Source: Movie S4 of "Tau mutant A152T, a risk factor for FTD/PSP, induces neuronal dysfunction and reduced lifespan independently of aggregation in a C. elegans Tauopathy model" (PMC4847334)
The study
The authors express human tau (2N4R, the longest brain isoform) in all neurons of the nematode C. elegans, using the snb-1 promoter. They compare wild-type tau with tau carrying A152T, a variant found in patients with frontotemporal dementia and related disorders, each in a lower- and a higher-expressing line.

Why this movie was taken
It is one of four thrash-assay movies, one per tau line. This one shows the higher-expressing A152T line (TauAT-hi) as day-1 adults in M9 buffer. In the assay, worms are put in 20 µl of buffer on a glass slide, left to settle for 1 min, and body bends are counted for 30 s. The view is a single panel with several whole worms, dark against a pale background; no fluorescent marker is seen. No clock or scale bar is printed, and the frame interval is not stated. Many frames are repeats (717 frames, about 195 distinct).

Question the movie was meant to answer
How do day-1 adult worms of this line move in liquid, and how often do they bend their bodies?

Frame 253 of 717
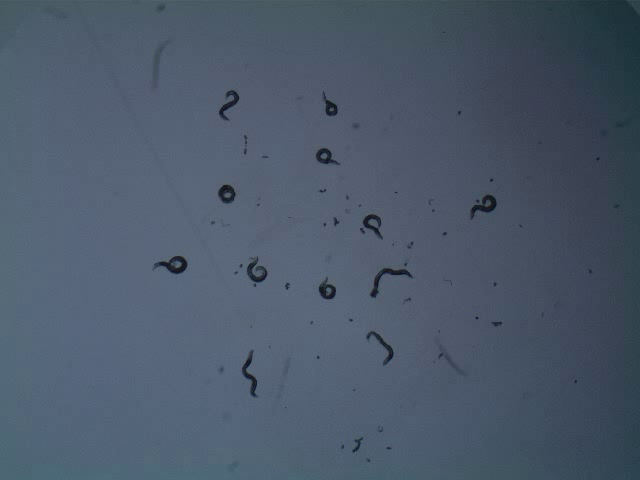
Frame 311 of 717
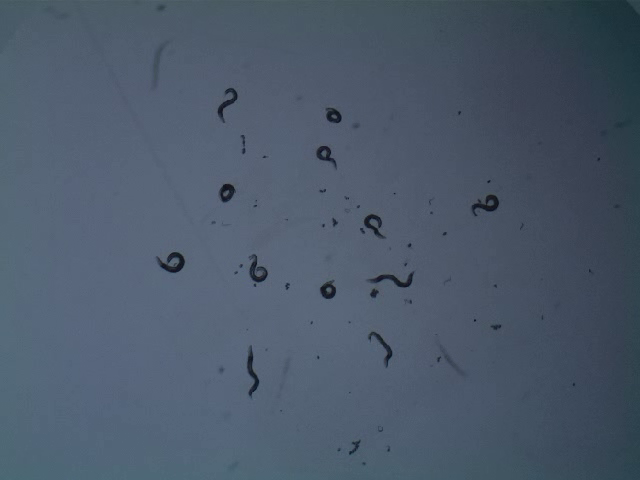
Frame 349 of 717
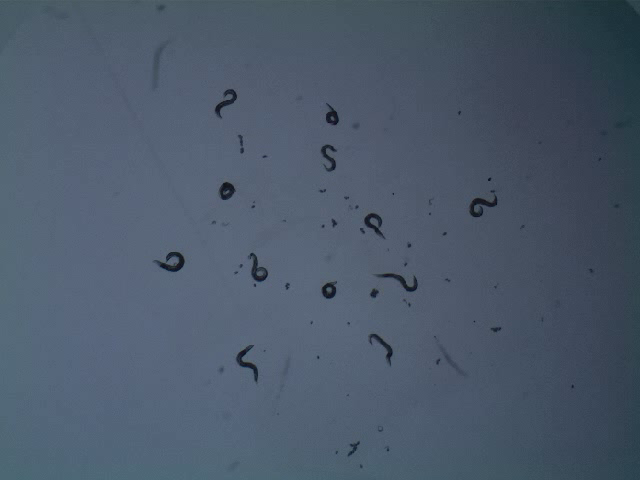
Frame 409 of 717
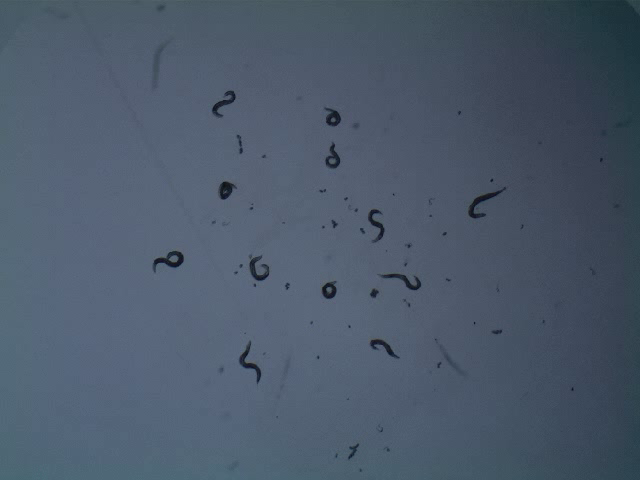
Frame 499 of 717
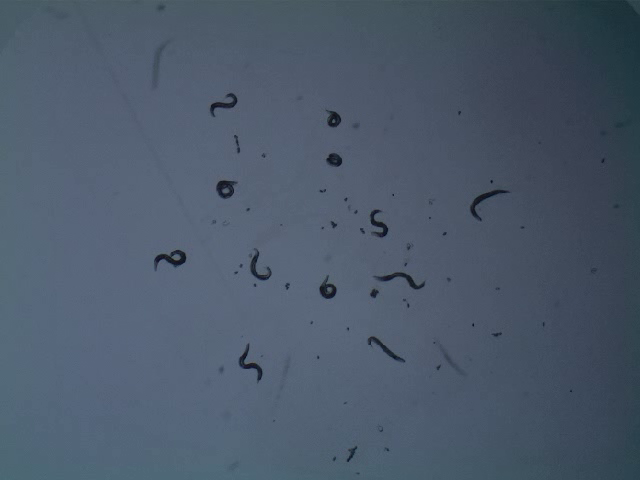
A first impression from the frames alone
The same animal can coil first on one side of its body and later on the other. The half-curled worm holds a hook or loop at its lower end from about frame 245 to 490, passes through an S (531-565), loses the old lower hook, then bends that end the other way and nearly closes a loop of opposite handedness (653-715). The worm below the uppermost ring has a loop at its upper end with a free lower tail (205-311), becomes an S (347-349), then closes a loop at its lower end, on the opposite body side (368-449). Coiling is therefore not locked to one side in these animals. That argues against a simple permanent loss of one side's motor neurons, and fits better with a circuit that sticks in whichever state it enters. The stuck-state reading is inference.

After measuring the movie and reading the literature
Some coiled tau worms swap coiling side
In four of the seven nearly paralysed tau worms whose posture could be followed well, a bend of the opposite direction crept along the body and turned the old curl round to the other side, while three kept the bend they had.

What could not be tested comes first. No vulva or head mark is visible, so dorsal and ventral cannot be named; there is no non-transgenic movie; and the cause was not measured.

The first reader's observation stands for both named worms. Midlines fitted to every distinct image show the half-curled worm turning from -297 degrees (frames 245-490) to +171 (653-717), and the worm below the uppermost ring from -234 (205-300) to +201 (368-449). Enlarged frames agree. In the second worm only the middle of the body truly reverses; one end keeps its sign.

Counting all worms with adequate tracking, 4 of 7 reverse the middle body: these two and two in the lower-expressing A152T line. Three of seven do not: two in this movie and one almost motionless worm in the lower-expressing line. The four were picked because they seemed to reverse, so this is not a frequency. Most other automatic fits failed and were left out.

In the four reversers, a boundary between opposite bends moves gradually along the body, with both signs present at once. A roll of the whole worm would flip every part together, so this speaks against a simple roll, though not against a twist. The pattern is not uniform. Only the half-curled worm shows a crossing over most of the body, and even there two neighbouring points are out of order. One of the other line's worms never reverses its far quarter, and the other ends as an open C after its old bend shrinks between two opposite ends.

The simplest reading is a slow alternating bend, part of a residual thrash; the paper counts about 2 per 30 s. This is inference. In these four animals it makes permanent loss of one side unlikely, and the paper shows GABA neuron gaps in both cords. The three fixed animals leave such loss open for others. The idea that the circuit sticks in whichever state it enters was not tested; long holds suit it, gradual change does not need it.

The source passages and figures viewed report coiling and paralysis, not side. The nearest paper opened already separates dorsal from ventral coils and finds that both signs average out in egl-30(gf) and unc-77(gf) during continuous exaggerated bends, while unc-8(gf) and unc-3 lock. What is left as new is that some A152T-tau worms can do the same, slowly. Marked worms and faster imaging with non-transgenic controls would decide whether slowing is the main defect.

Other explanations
1. Roll or segmental twist, so the same anatomical side is used: about 0.15. For: no anatomical mark, and out-of-plane turns in Tauwt-hi. Against: a whole-body roll would flip all curvature together, but opposite signs coexist while the boundary moves (4 of 4 reversers).
2. Ends swapped during overlap: under 0.05. Both ends stay visible through the reversals of A and B. Overlap does defeat the fit elsewhere (B after ~460; several worms).
3. Latching neural state, as the first reader proposes: about 0.3, compatible with the best explanation. For: A holds its curl through 245-490, lo4 is almost motionless (total -133 to -117). Against: gradual boundaries. No neural data.
4. Permanent one-sided loss: unlikely (under 0.1) in the 4 reversers, subject to rival 1; not excluded in the 3 that did not reverse or in the untracked rings.
5. Flow or drift: under 0.03; debris beside A stays fixed.

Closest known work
Nearest: PMC4595081 (opened, passages). Coiler mutants: ventral and dorsal coils separated; in egl-30(gf) and unc-77/nca-1(gf) posterior coils are dynamic and the two signs average out during exaggerated bends; in unc-8(gf) and unc-3 anterior coils are static. Same: coils of both signs, and bends continuing through coiling. Left as new: only that some A152T-tau worms do this, and slowly. It assigns dorsal and ventral; I cannot.
PMC7986531 (opened, passages): loss of GABA transmission slows undulation; discusses a model of bistable motor neurons pausing. Not tau, no coil reversal.
PMC6173582 (opened, passages): activating all cord cholinergic neurons gives deep bends without dorsal or ventral bias. Optogenetic.
PMC4102393 (opened, passages): curling as a percentage of time; the measure as described carries no side.
PMC4847334 (opened): the source.

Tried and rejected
Automatic tracking of the other ten worms in each TauAT movie (in TauAT-lo this covers all ten, including lo3 and lo7): 4 of 20 had no usable open frame (m6, lo1, lo2, lo9), and most other fits were visibly wrong in overlays (m0-m3, m7-m9, lo0, lo5, lo6, lo8), so their sign changes are not counted, for or against. Only m4, m5 and lo4 were added as adequate, and all three count against generality; tips are poor in m4 and m5. The automatic fit of lo7 repeats its middle-body reversal (0.35-0.55 from -96 to +138, axis reversed); that of lo3 is poor late, so its hand-started fit is used.
Head/tail by darkness was ambiguous, so no forward or backward claim. Earlier crops missed the worms. Wild-type tau bend speed was not measured, so 'slow' rests on the paper's thrash counts and an inferred frame rate. My earlier statements that the same end-to-end front occurs in TauAT-lo and that fronts took 5-9 s were too wide and are withdrawn.

